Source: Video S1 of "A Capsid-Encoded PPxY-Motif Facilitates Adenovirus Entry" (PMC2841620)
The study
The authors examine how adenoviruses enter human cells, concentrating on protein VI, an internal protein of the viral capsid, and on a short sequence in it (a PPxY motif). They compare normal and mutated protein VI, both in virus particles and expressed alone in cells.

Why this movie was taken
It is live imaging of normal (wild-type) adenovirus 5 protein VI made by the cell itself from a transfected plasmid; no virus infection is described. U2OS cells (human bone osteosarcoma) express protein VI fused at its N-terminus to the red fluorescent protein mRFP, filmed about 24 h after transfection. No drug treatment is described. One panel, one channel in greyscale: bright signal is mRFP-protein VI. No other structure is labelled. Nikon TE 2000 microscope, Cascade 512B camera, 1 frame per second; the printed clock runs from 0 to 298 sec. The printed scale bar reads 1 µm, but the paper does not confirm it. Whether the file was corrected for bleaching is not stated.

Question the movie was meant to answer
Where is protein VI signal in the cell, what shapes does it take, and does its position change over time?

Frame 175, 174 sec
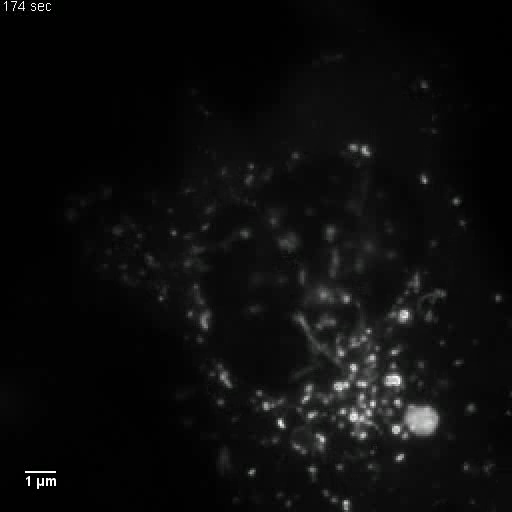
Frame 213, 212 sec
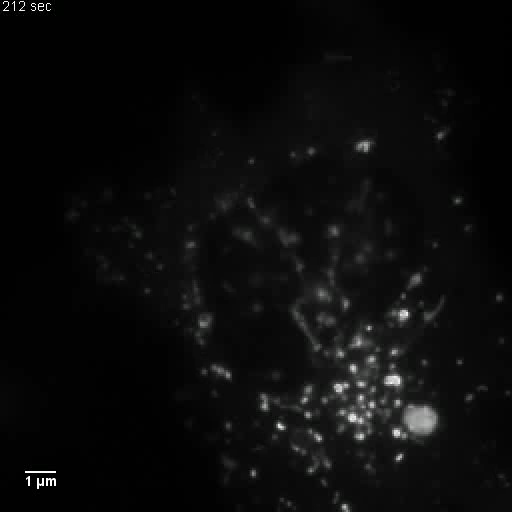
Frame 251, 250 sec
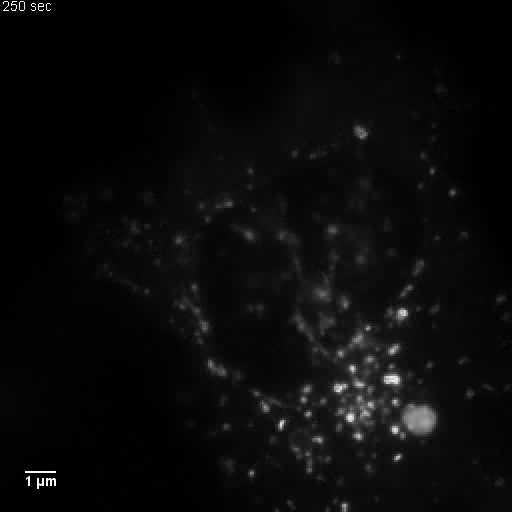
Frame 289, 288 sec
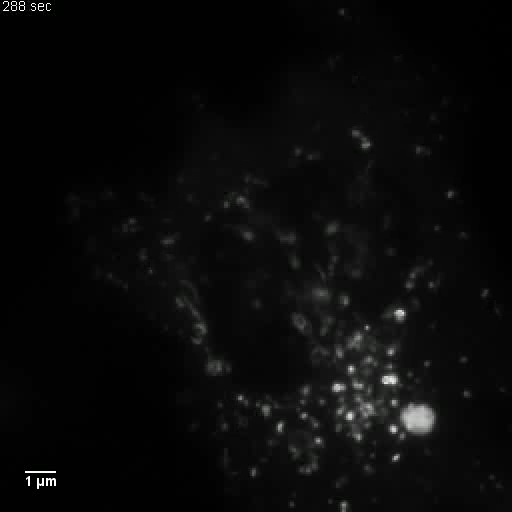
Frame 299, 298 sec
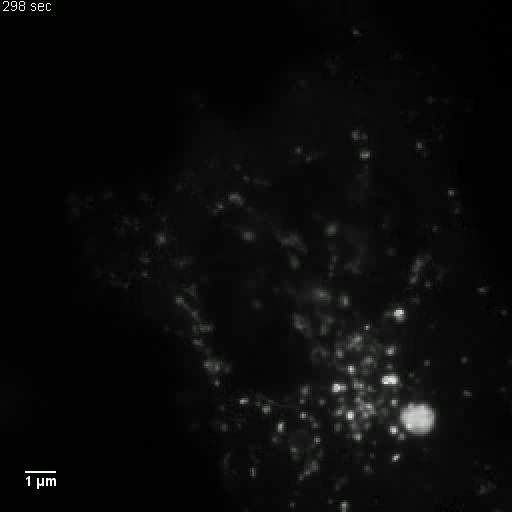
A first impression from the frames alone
One compartment gains signal late while its neighbours keep fading. Seen: the largest body dims with the rest of the cell until about 263 sec, then rises by roughly 40-50%, peaks near 292-294 sec and starts to fall. Its outline stays constant, nearby vesicles do not brighten, and no large carrier is seen joining it. Whole-field gain or lamp changes should affect the neighbours, and a focus change should alter outlines. Known: protein VI can disrupt membranes, and lysosomal lumens are acidic and degradative. Inference: a sudden lumenal change, such as permeabilisation with a pH rise, dequenching of densely packed mRFP or swelling in z, could brighten existing protein. Fusion of many small carriers, or a fusion above or below the focal plane, is the simpler alternative. A local leak caused by protein VI without virus would be the most interesting outcome.

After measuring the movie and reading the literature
One large compartment brightens while its neighbours fade
In one cell making a fluorescent adenovirus protein without virus, the largest labelled compartment became about half again as bright over 25 seconds while almost everything around it kept fading, and one film cannot tell whether another compartment joined it or it changed inside.

The cell makes adenovirus protein VI tagged with mRFP, with no virus described. Does its largest labelled compartment really brighten late, and why? No test of mechanism is possible here: there is one focal plane and no marker of acidity, damage or membrane.

The brightening is real, in 1 of 1 body of this size, in one cell. Its light fell smoothly until about 267 s, then rose 1.5-fold by 293 s, about 1.6 times what its own fade predicts. Of 59 tracked neighbours, one rose by more than a fifth; the median fell to 0.93. With fixed regions 10 of 69 were level or up, two clearly so, both dim. Background, sharpness and position of the cluster were steady. No pixel was saturated and the rise spans about 25 frames.

The first description needs two corrections. In the first 70 s the compartment changed from ring to filled disc, its centre brightening while the field dimmed, though its rim was clipped. And the fall after the peak is only about 3%.

The cause is untested. A second compartment overlapping or merging from above or below is slightly preferred: the added light is off-centre towards the cluster, and afterwards that side dims while the far side holds. Against this, the added light fills almost the whole body nearly at once, and the donor would need more light than any tracked neighbour carries. A change inside the compartment explains the filled shape and the earlier ring-to-disc change, but not the lopsidedness. Lack of a spreading halo decides nothing, because the body's own faint halo did not scale either. Many small in-plane carriers are unlikely: the rest of the field should have lost about 2% and did not, with an error near 0.55% and extremes of about 1%. A height change alone is less likely because light over a wide area still rises 1.4-fold.

Leakage caused by protein VI is possible but unsupported.

The paper analyses motion and location; text passages, Figures 4, 5, 7, S1 and S6 and Video S2 show no such event. Video S2 is a weak control: short, with small or clipped bodies, and its apparent rises were not all resolved. Late-endosome fusion, virus-caused endosome damage and lumenal pH probes are known. What is left is one well-measured, unexplained event, of modest interest until seen again in depth with a damage or pH marker.

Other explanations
1. Change in place, e.g. label moving from shell to lumen, dequenching, or pH rise: about 35%. For: domed, volume-like added light with nearly simultaneous rise; the same body had already gone from ring to filled disc. Against: off-centre rise and one-sided dimming; the ratio falls from 1.55 at the centre to 1.12 at 20 px and the halo did not scale, so it is not uniform brightening. mRFP is only modestly acid-sensitive (established knowledge, untested here), and lumenal location is unproven. Membrane leakage is one sub-case, about 8%.
2. Height or z change of the body alone: about 13%. For: ring to disc, slight narrowing, centre gains most. Against: light summed to 34 px still rises 1.41x.
3. Many small in-plane carriers: about 5%. Full transfer would cut the rest of the field by about 2%; observed deviation was +0.2% with a hold-out scatter of 0.55% and extremes of -0.6 and +1.1%. No stream seen.
4. Lamp, gain, focus, background subtraction or codec: about 5%. Against: neighbours, focus and smooth rise. For: Methods mention background subtraction and bleach correction, and the file is heavily compressed.

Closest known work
Nearest opened: PMC8186482 (passages), kiss-and-run or full fusion between late endocytic organelles. Same kind as the preferred reading; it uses electron microscopy and no protein VI.
PMC5325606 (passages): adenovirus protein VI membrane damage marked by galectins in infected cells. Same protein; virus-driven and read by galectin.
PMC11698090 (passages): lysosomal probe whose pHluorin (pKa 6.5) unquenches on neutralisation. Relevant to rival 1; different fluorophore and drugs.
PMC2841620 (source): same cell and probe, motility only.
PMC9342788, PMC7564661: abstract openings only.
Left as new: one timed, unexplained brightening of a single protein VI compartment. Eight searches gave no title or abstract opening reporting it.

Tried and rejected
Whole-field gain, lamp or focus change: rejected. Saturation release: no clipped pixels late. Keyframe step: rejected.
Withdrawn: my earlier argument that absence of a halo favours a change in place; a check shows the halo is uninformative, and I moved the preferred reading accordingly.
Not used: a check (misplaced region); the a check count of rising tracks (tracks jump to passing vesicles); early core/ring values of four smaller rings, too poorly centred to show whether they also filled.
In Video S1 the area scan on bases above 70 gives 1.50x for this body and 1.22x for the next place, but on bases above 50 other places reach 1.41x; these were not resolved one by one. The printed 1 µm bar looks implausible for this nucleus (inference), so sizes stay in pixels.

